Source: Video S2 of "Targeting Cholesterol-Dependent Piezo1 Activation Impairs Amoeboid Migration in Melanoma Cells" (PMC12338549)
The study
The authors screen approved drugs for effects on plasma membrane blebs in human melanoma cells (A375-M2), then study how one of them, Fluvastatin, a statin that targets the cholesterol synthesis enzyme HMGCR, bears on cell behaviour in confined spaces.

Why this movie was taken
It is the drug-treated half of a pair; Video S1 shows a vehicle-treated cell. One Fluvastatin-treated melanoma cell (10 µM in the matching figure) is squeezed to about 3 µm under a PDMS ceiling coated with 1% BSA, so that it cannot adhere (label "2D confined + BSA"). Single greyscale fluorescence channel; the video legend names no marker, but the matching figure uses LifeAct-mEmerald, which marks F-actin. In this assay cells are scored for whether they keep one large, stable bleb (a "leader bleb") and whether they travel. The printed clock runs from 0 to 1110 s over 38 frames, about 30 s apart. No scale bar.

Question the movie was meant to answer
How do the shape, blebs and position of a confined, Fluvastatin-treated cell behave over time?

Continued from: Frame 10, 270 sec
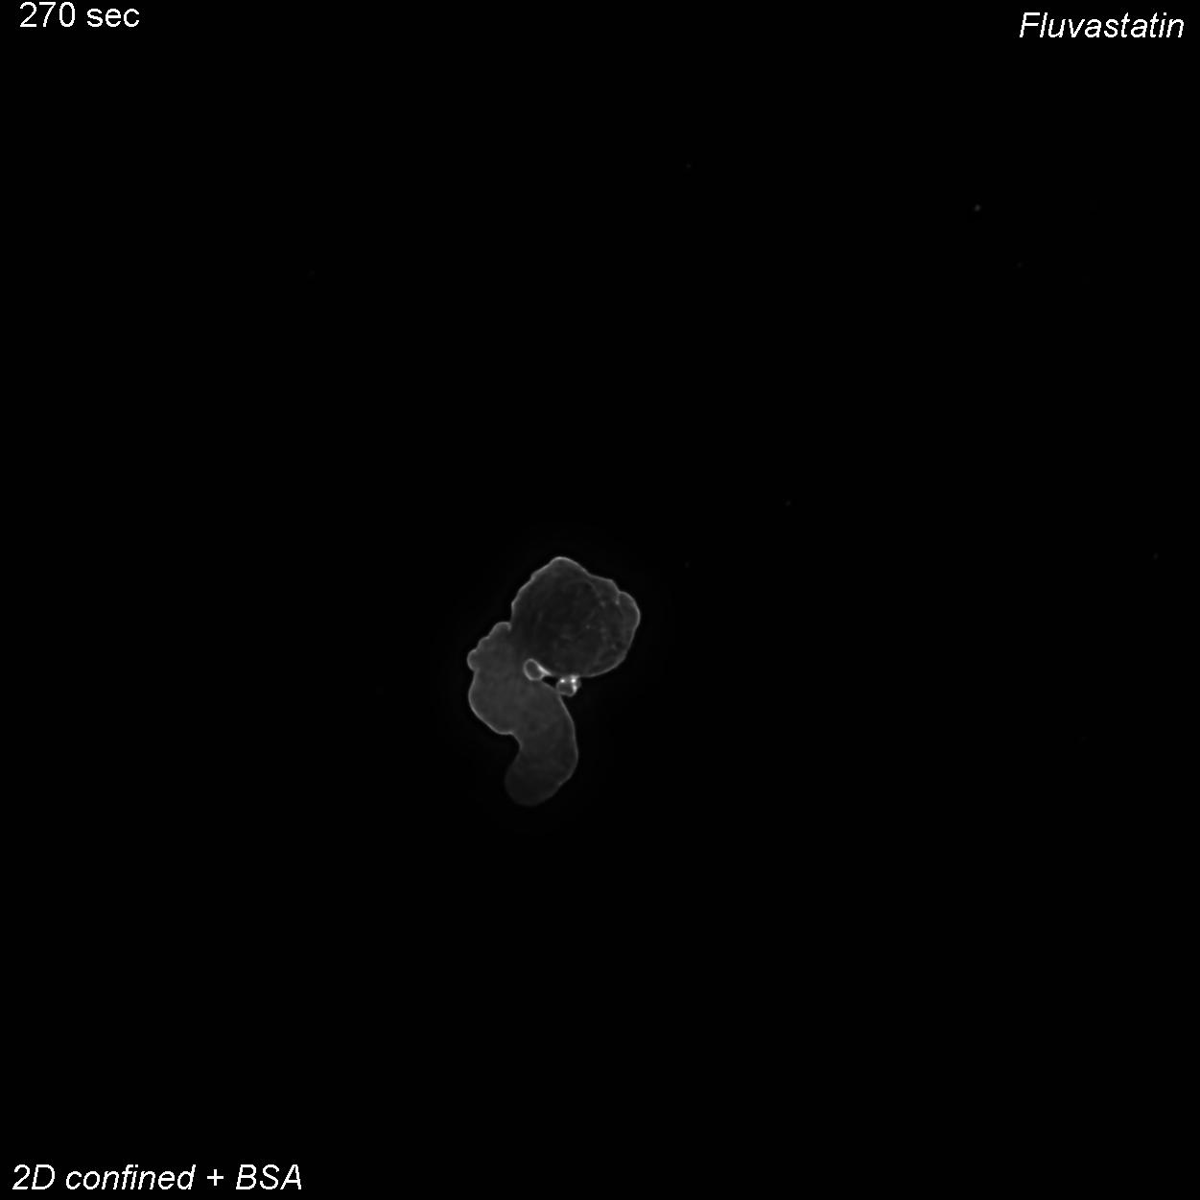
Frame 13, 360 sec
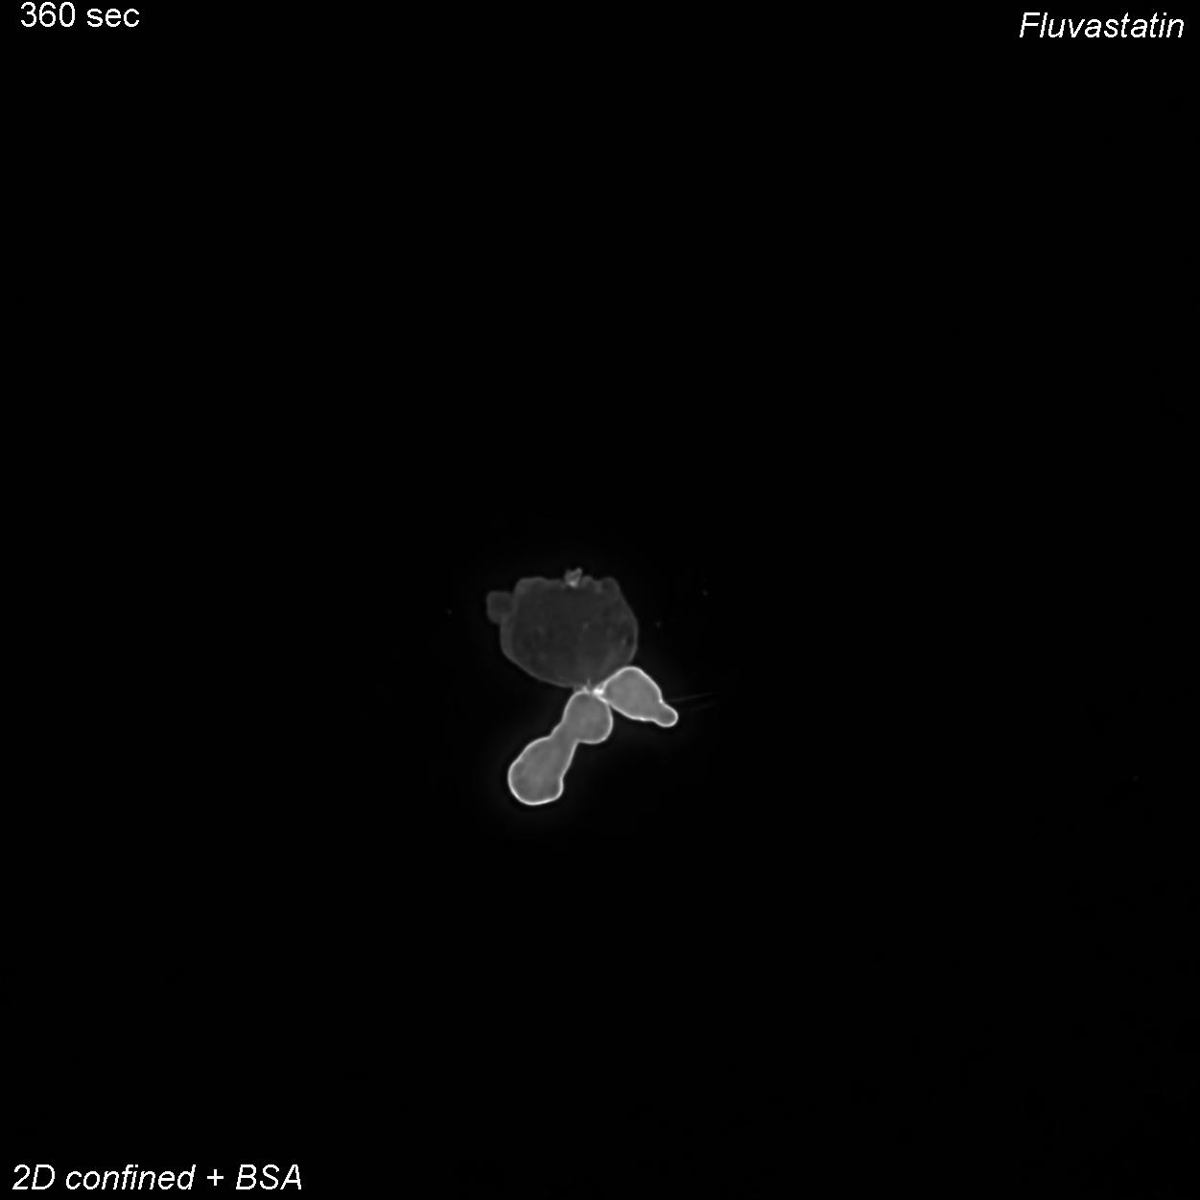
The cell divides its outflow between two competing blebs rather than committing to one. By 300 s the broad opening on the flank has closed to a narrow, actin-rich neck, with one tapering lobe beyond it. This neck lies at the old knots, so that site was not abandoned, as I implied, and probably remains a contractile outlet. By 330 s a thick finger and a thin, beaded tube leave it in different directions, probably by redistribution of the same volume.

By 360 s the finger has become a dumbbell and the tube a short pear with a knob. Beading and waisting suggest cortical tension pinching narrow cylinders, though local actomyosin rings are possible. Both arms brighten behind continuous rims while the body stays dim, fitting cortical actin accumulation as they age. Faint threads beyond the knob may be membrane tethers left by retraction.

The body's large, dim blebs at 300 and 330 s give way to small ones and a crumpled, actin-rich knot, perhaps a collapsed bleb. Net travel remains negligible.

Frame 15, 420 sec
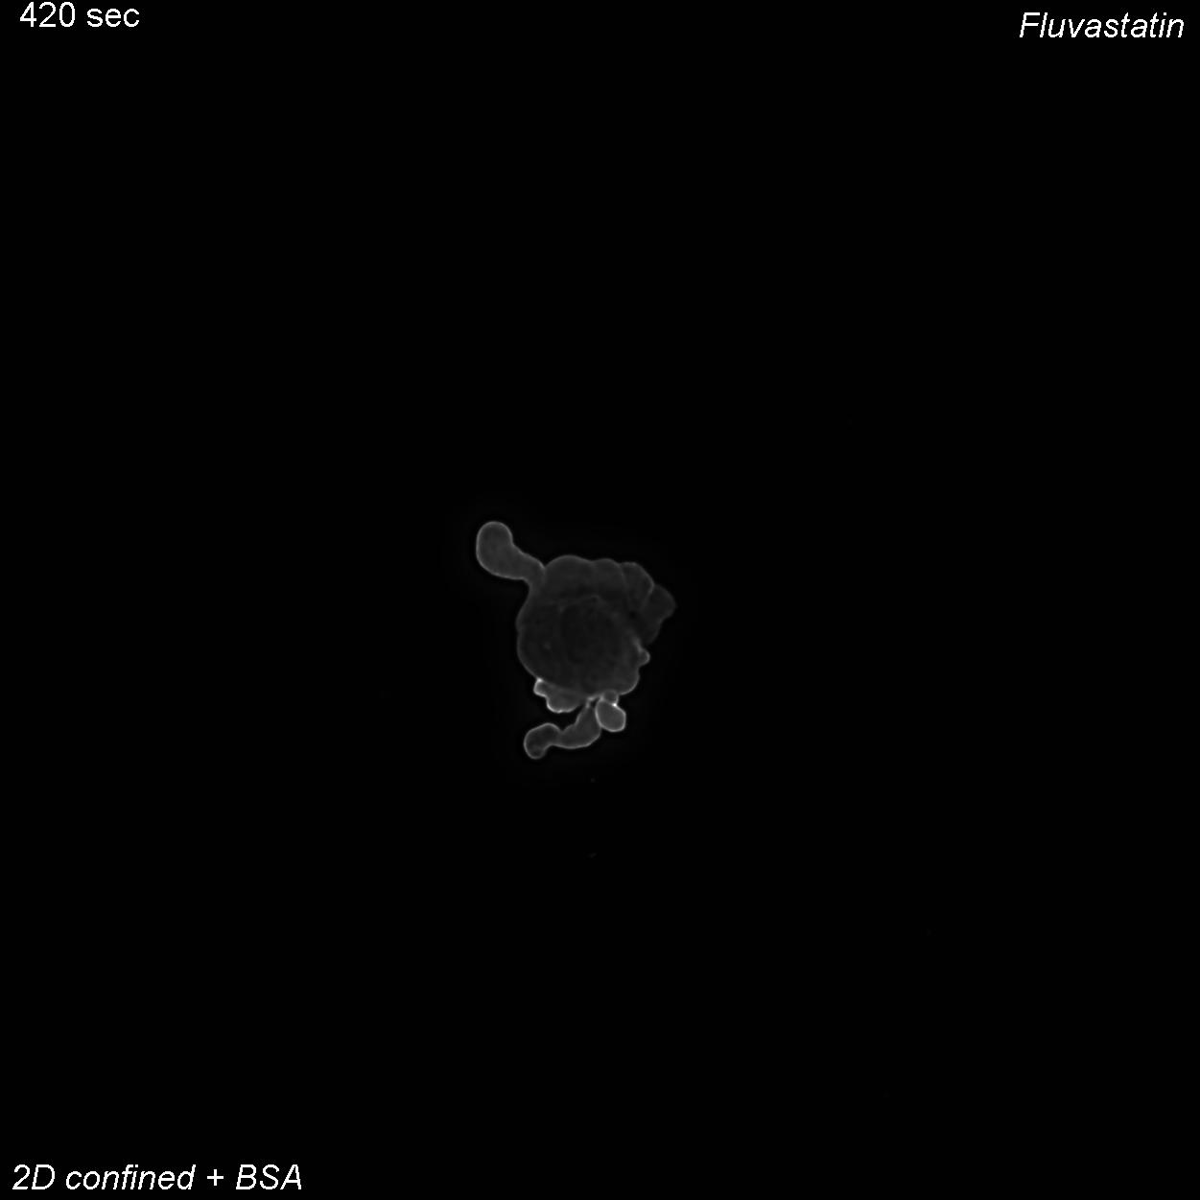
The cell breaks its long-standing bias toward one outlet and sends pressure to the opposite side. By 390 s the dumbbell has rounded into a sphere behind an even actin rim, as uniform cortical tension would produce, while the pear has become a curved finger. Within the next 30 s the sphere is lost, leaving only a thin, lobed tube and a small bud at the old neck. Meanwhile the body's far side swells into overlapping dim blebs and sends out a new stalked bleb. Most of the volume therefore probably drained back through the neck and the body, though which arm became the tube is unresolved.

Arcs inside the swollen side may be cortex left by detachment, and the intense, crumpled edge near the neck probably marks collapsed blebs. The remaining tube is dimmer than its predecessors, so shrinkage does not always concentrate actin; thinner projections may also simply hold less probe. The body stays nearly in place despite this reversal.

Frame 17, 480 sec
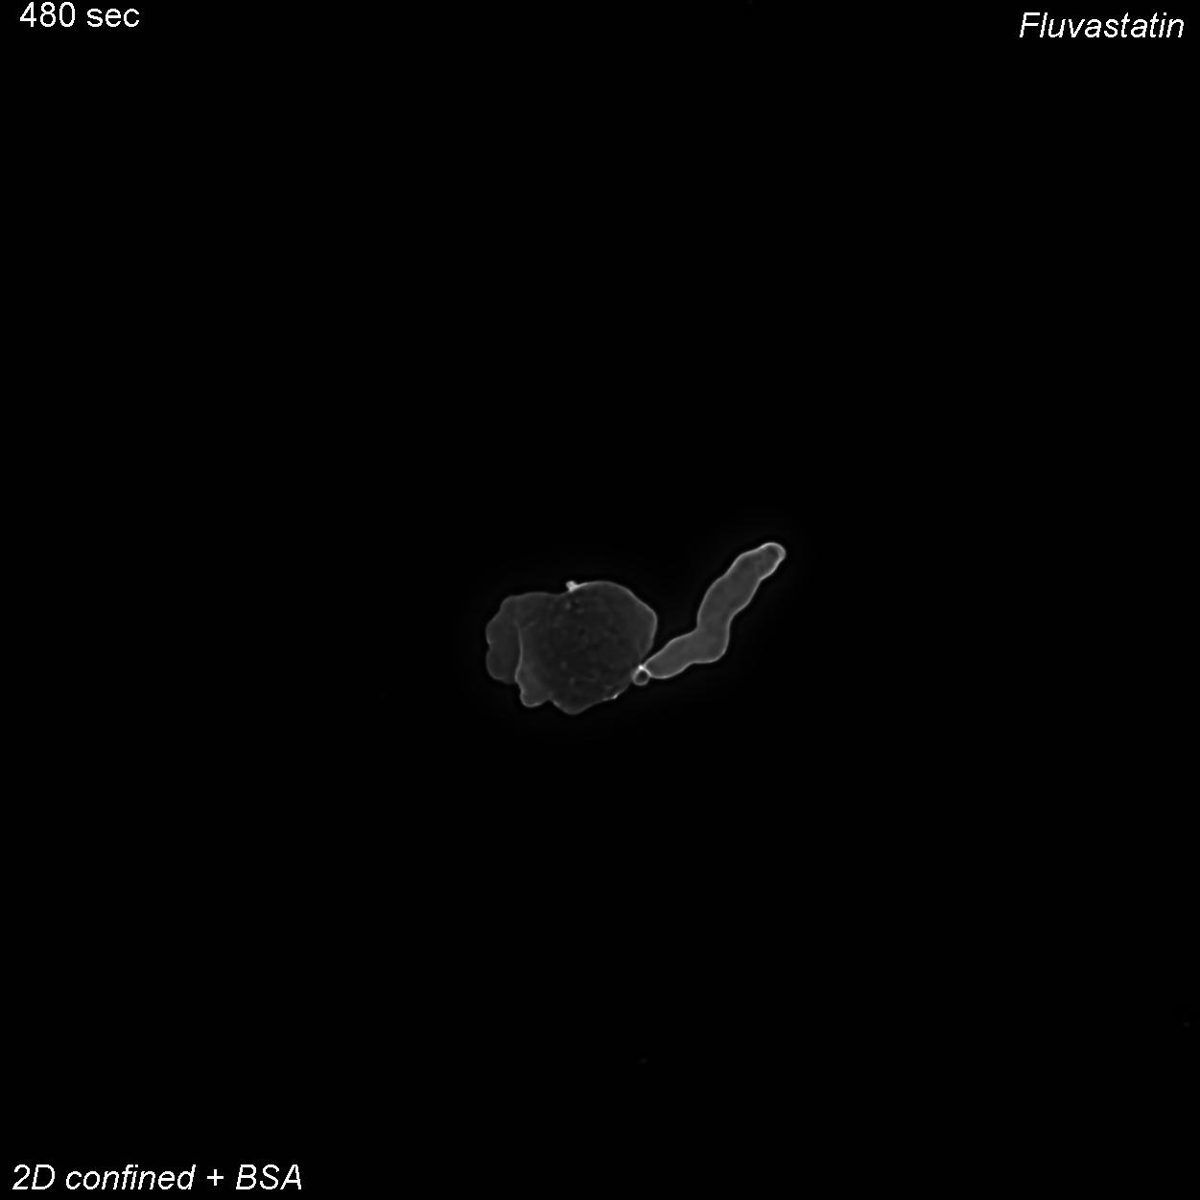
The cell quickly gives up its reversal and sends its outflow back through the old outlet, so the break in bias I described was only transient. By 450 s the far stalked bleb is reduced to a short, brighter-rimmed lobe among other small blebs, while a large lobed bleb has filled beside the old neck, probably with cytoplasm from the drained blebs. A dim cap lies beyond an actin arc on its outer side, as expected of fresh detachment.

By 480 s a single long, wavy bleb extends to that side, so the cap probably marked the direction of advance. Its rim is now continuous and strongest at the tip, suggesting cortex has caught up there. An intense spot still marks the neck, now about 60° farther around the body than at 420 s. A dark, vacuole-like inclusion and a bright spot inside the body shift the same way, so the body has probably turned in place and carried its outlet along. The collapsed blebs leave a compact actin knot, yet a broad dim bleb swells opposite the long one. This is a leader-like shape without demonstrated persistence, and the body has barely moved.

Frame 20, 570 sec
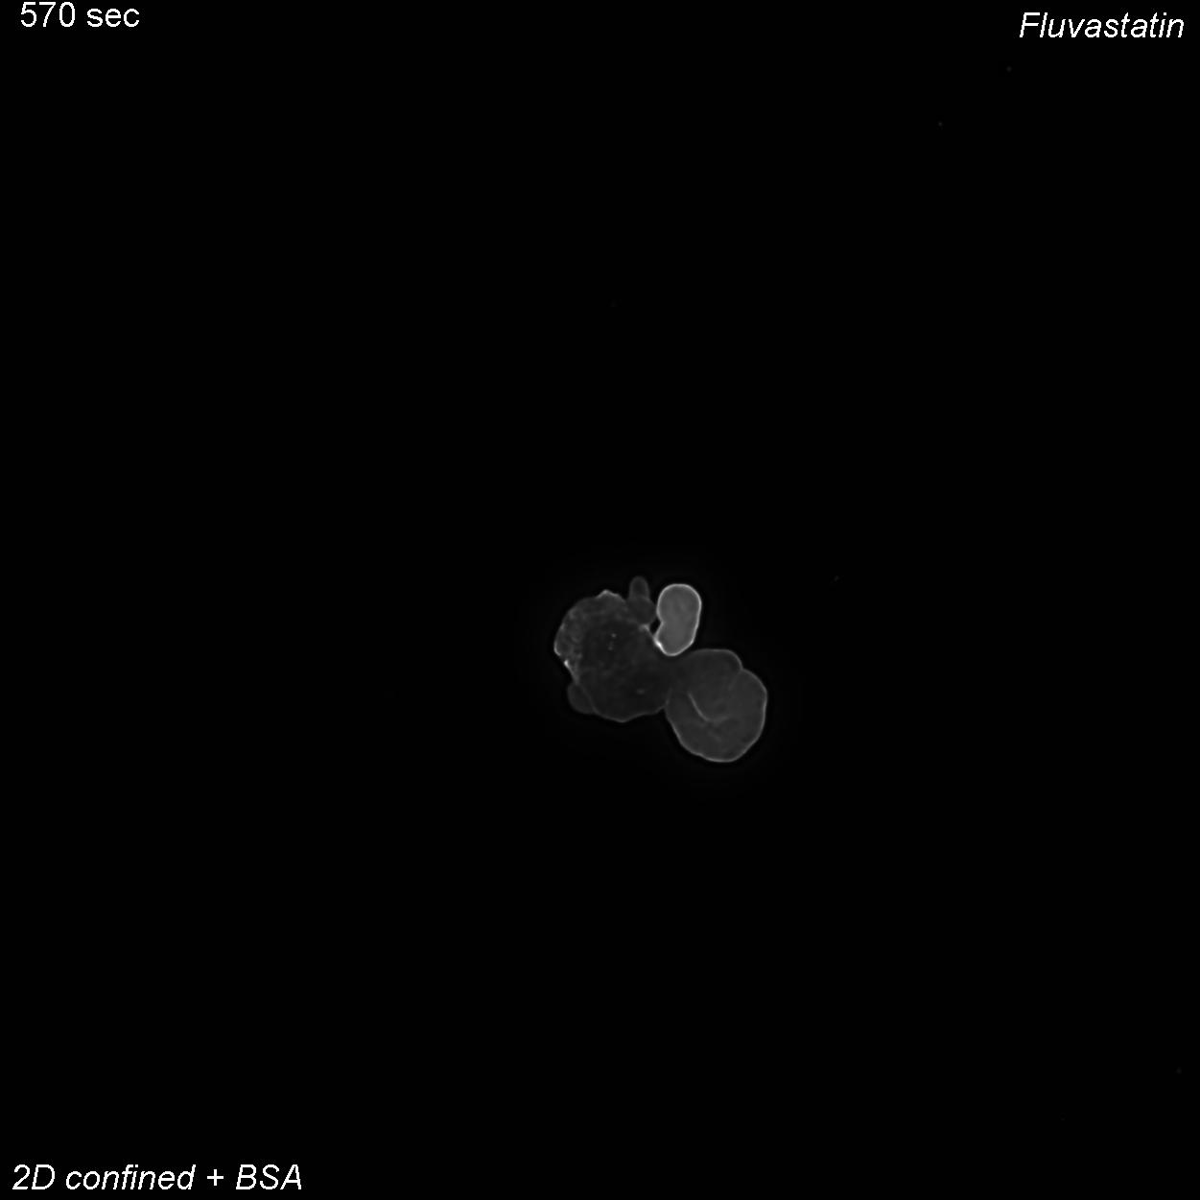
The cell contracts its leader-like bleb within 30 s but does not lose it, then sends much of its volume into a second bleb through a wider opening. By 510 s the long bleb has contracted into a bright, evenly rimmed oval, while a thin, wavy bleb leaves another side of the body, with an intense actin spot at its base. By 540 s the oval has bent, the second bleb has shortened and brightened, and the body's edge carries many dim blebs. The dark inclusion has moved about another quarter-turn in the same direction, so the body is probably still turning with its outlet.

By 570 s one flank has inflated into a dim lobe about four-fifths the area of the body, probably by expansion of the smaller blebs already there. The bright bleb has shrunk by nearly half and the other blebs are reduced too, so all probably supplied cytoplasm. An arc inside the lobe is probably cortex left by detachment. The opposite side is crumpled and actin-rich, fitting resorbed blebs and a contracting rear. The body has shifted only slightly toward the lobe, so it remains unclear whether this polarity will last long enough for travel.

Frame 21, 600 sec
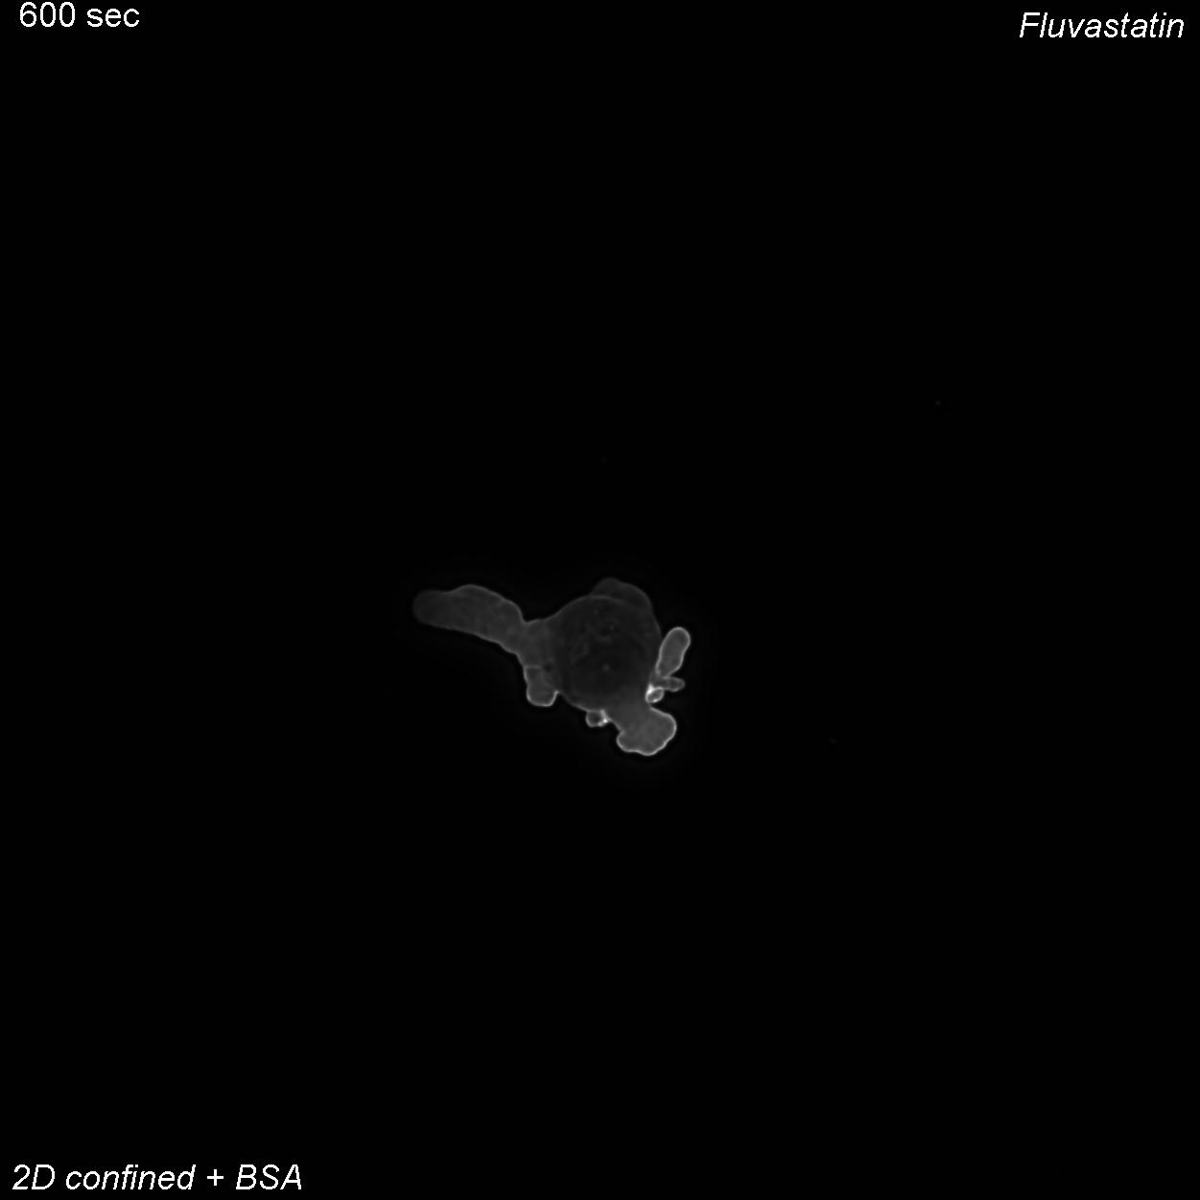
The cell reverses its polarity within 30 s, draining the large lobe and sending a long bleb out of the opposite side. The lobe is probably now the much smaller, scalloped one, whose stronger actin rim fits cortex re-forming and contracting to push cytoplasm back through the body. Much of what the lobe lost was therefore probably rerouted into the new bleb, whose dim, almost rimless tip suggests membrane freshly parted from cortex.

This bleb leaves near the crumpled, actin-rich edge I read as a contracting rear, so that polarity was at best transient. That cortex may have torn or detached under its own tension. A small bleb still sits beside the new one, much where one lay at 570 s, so expansion of that bleb is the less likely source.

The old bright bleb has probably shrunk to a finger with small buds and intense actin knots at its base, as expected of resorption. If so, it and the lobe have both shifted about 45° the same way around the body, which may have turned modestly. A wide opening did not stabilise the lobe, and the body remains nearly in place.

